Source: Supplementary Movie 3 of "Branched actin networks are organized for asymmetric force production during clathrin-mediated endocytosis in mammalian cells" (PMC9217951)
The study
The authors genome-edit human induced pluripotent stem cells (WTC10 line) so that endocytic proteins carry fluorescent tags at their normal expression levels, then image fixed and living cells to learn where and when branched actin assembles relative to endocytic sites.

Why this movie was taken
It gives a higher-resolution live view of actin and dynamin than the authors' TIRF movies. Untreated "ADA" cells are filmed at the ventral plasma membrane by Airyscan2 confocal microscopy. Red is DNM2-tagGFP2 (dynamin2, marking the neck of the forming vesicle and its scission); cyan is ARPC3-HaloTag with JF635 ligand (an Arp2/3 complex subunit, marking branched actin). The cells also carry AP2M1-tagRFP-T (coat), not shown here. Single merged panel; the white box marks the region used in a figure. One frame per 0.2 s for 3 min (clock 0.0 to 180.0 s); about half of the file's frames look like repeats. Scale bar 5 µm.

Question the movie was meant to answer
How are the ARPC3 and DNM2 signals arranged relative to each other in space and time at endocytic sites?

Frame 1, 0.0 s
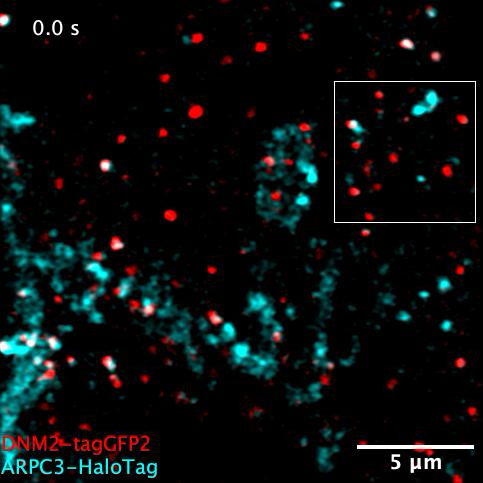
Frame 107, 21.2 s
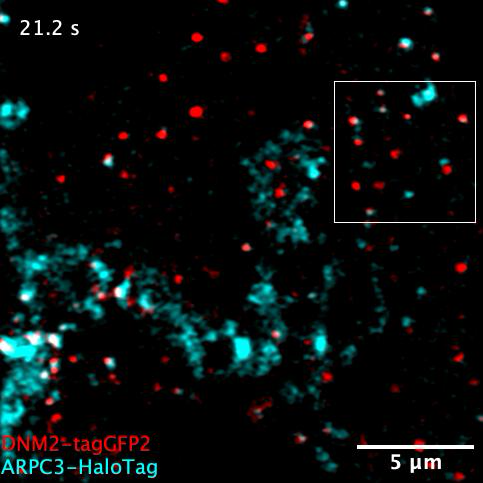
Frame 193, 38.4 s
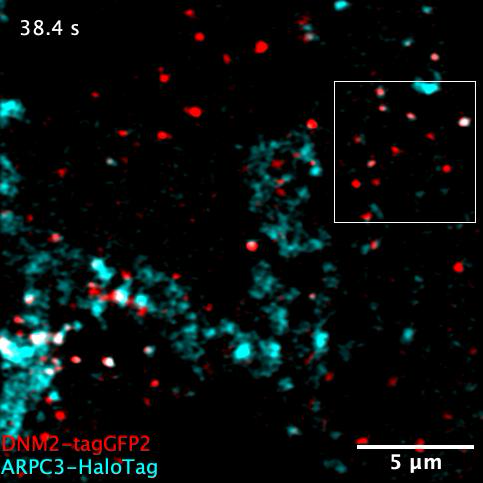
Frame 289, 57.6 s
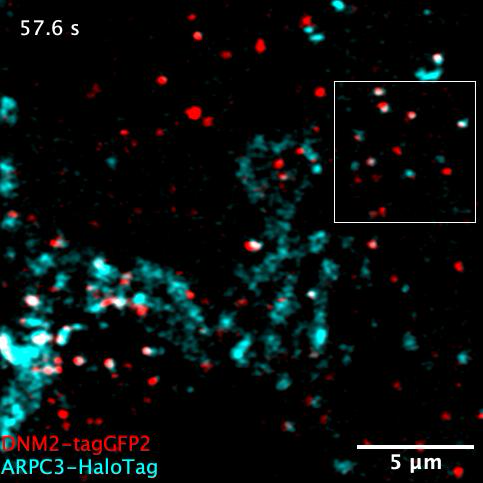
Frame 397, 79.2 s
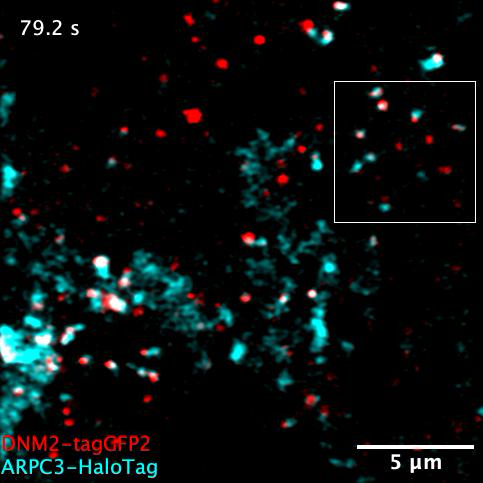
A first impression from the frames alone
A micron-sized ARPC3 body glides steadily in one direction and meets a near-stationary DNM2 site on the way. Seen: the body starts just inside the top of the box. It moves toward the upper field by roughly 1.4 µm in the first minute (about 20-25 nm/s). A similar body continues upward to near the field edge, about 3.5-4 µm in total. Fixed DNM2 spots and the box contents do not shift with it, so stage drift is unlikely. A DNM2 site about 2 µm ahead stays nearly in place. It becomes strongly ARPC3-positive as the body arrives (about 56-82 s), the ARPC3 curves around it, and DNM2 is then mostly lost while the ARPC3 body moves on. Inference: this may be a self-propagating or motile Arp2/3 structure (a ventral wave fragment, small protrusion or actin-propelled organelle) that supplies branched actin to a pit from outside. If so, some sites where ARPC3 rises late would reflect encounter with travelling actin instead of nucleation at the pit. Caveat: the body dims and rebuilds after about 90 s, so the late part may be a different structure.

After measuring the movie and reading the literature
A crawling actin patch passes an endocytic pit
In one cell, one micron-sized patch of branched-actin protein crawled about 4 µm in three minutes and passed over one nearly stationary dynamin-marked site, which already carried its own branched-actin signal about a minute before the patch arrived.

What could not be tested comes first: this is one body, one encounter and one cell; the coat channel is absent; and no marker identifies the body. What follows describes that event and does not establish a mechanism.

Most dynamin spots here stay roughly in place while they brighten and fade. One ARPC3 body in the upper right instead crosses about 4 µm in under three minutes, with no dynamin travelling with it. A track (442 of 451 frames) and a kymograph show one continuous band averaging 23.5 nm/s. The movement is stop-and-go, from about zero to 67 nm/s, not steady. Field-wide drift is absent, but 9 of 17 nearby dynamin tracks creep the same way at a few nm/s, so a small flow may add to the motion. Two other ARPC3 tracks glide 1.2-1.3 µm at similar speeds, so the body is not wholly exceptional.

The body overlaps a dynamin site from about 58 to 92 s, lying below it before and above it after. The first reader suggested that it may supply the site's actin. As initiation, the measurements oppose this: the site carries ARPC3 in the first frame, across a dark gap; its main rise begins 15-20 s before edge contact; and 4 of 4 hand-chosen neighbours rise late without a body. Against my own reading, faint ARPC3 strands bridge the gap from about 30 s and the target's peak is at or above those of the neighbours, so a partial contribution is possible. Overlapping light would produce the same high peak.

After passage ARPC3 at the site is gone while weak dynamin flickers to the end. None of the 4 neighbours retains dynamin. This is the reverse of the dynamin loss first reported, and might be a different structure. A dynamin shift of up to 0.2 µm toward the departing body is seen, but has no null.

The speed, 1.4 µm/min, falls within published ventral actin waves and moving spots (1.61±1.06 µm/min). That range is broad and the body is smaller. An actin-driven unlabelled vesicle remains the main rival. Movie 2 holds one comparable AP2-negative streak; passage over a pit was not reproduced.

The paper does not describe this event. Its randomised pairing attributes most early ARPC3 at pits to chance overlap with nearby actin. One passing patch does not challenge the late, local assembly reported. I score it as a single new example of a known kind.

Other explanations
1. Actin-propelled vesicle or organelle with the body as its tail (about 20%). For: cup often open toward the direction of travel, which could hold an unlabelled cargo. Against: no cargo seen; slow, with pauses (faster usual rocketing is established knowledge, not measured here).
2. Bulk cortical flow carrying a clump (about 12%). For: 9 of 17 nearby DNM2 tracks creep the same way; faint ARPC3 features also move up at 125-175 s. Against: the body is several times faster, stop-and-go, and the target site did not creep.
3. Sequential static spots, splicing, drift or bleed-through (<5%). Against; red-only signal gives green of about 4 at the same site.
4. The body supplies ARPC3 to the site, the first reader's inference (about 15% as a partial contribution, <5% as initiation). For: strands ahead of the body while the site rises; target peak (up to 233) is at or above the four controls (103-222), though overlap light would do this; ARPC3 leaves with the body. Against: ARPC3 present at 0 s; 4 of 4 controls rise without a body.
5. The encounter changed the DNM2 outcome (about 10-15%). For: the target retains DNM2 of about 65-145 to the end, 0 of 4 controls do. Against: retention is the opposite of the first reader's claimed loss; the late red spot could be a new or different structure; n=1.

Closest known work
Nearest: PMC3206032 (opened, passages read): ventral F-actin waves, including moving spots, with Arp2/3-mediated assembly, 1.61±1.06 µm/min, away from the cell edge. Same: speed range, location, moving-spot form. Differs: U2OS, F-tractin, features >1.5 µm²; no pits in the passages read. What is left as new: one example, in stem cells with endogenous ARPC3, of such a patch passing a dynamin site.
PMC9217951 (source, opened): chance overlap of nearby actin with pits is controlled statistically. Differs: no travelling body followed.
PMC9576739 (opened, passages): branched networks can start at microtubule tips and extend toward clathrin structures; comet tails. Differs: electron microscopy snapshots for that claim; no passing body.
PMC4358339 (opened, passages): N-WASP/Arp2/3 comets on endocytic vesicles in OCRL-deficient cells. Differs: disease cells, vesicle-borne.
PMC4370635 (abstract only): ventral actin rosettes expanding as waves.

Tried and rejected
Drift, splicing and sequential static spots rejected. Bleed-through rejected using the same site after passage. Automated search for movers in Movie 2 rejected, because AP2 gave more apparent movers than ARPC3. Second glider at the left edge not supported by its kymograph. One control script printed nothing and was rerun. Not done: a null for the dynamin shift, a blind or full set of control sites. Movie 1 (no ARPC3) and Movie 4 (beads) not opened.

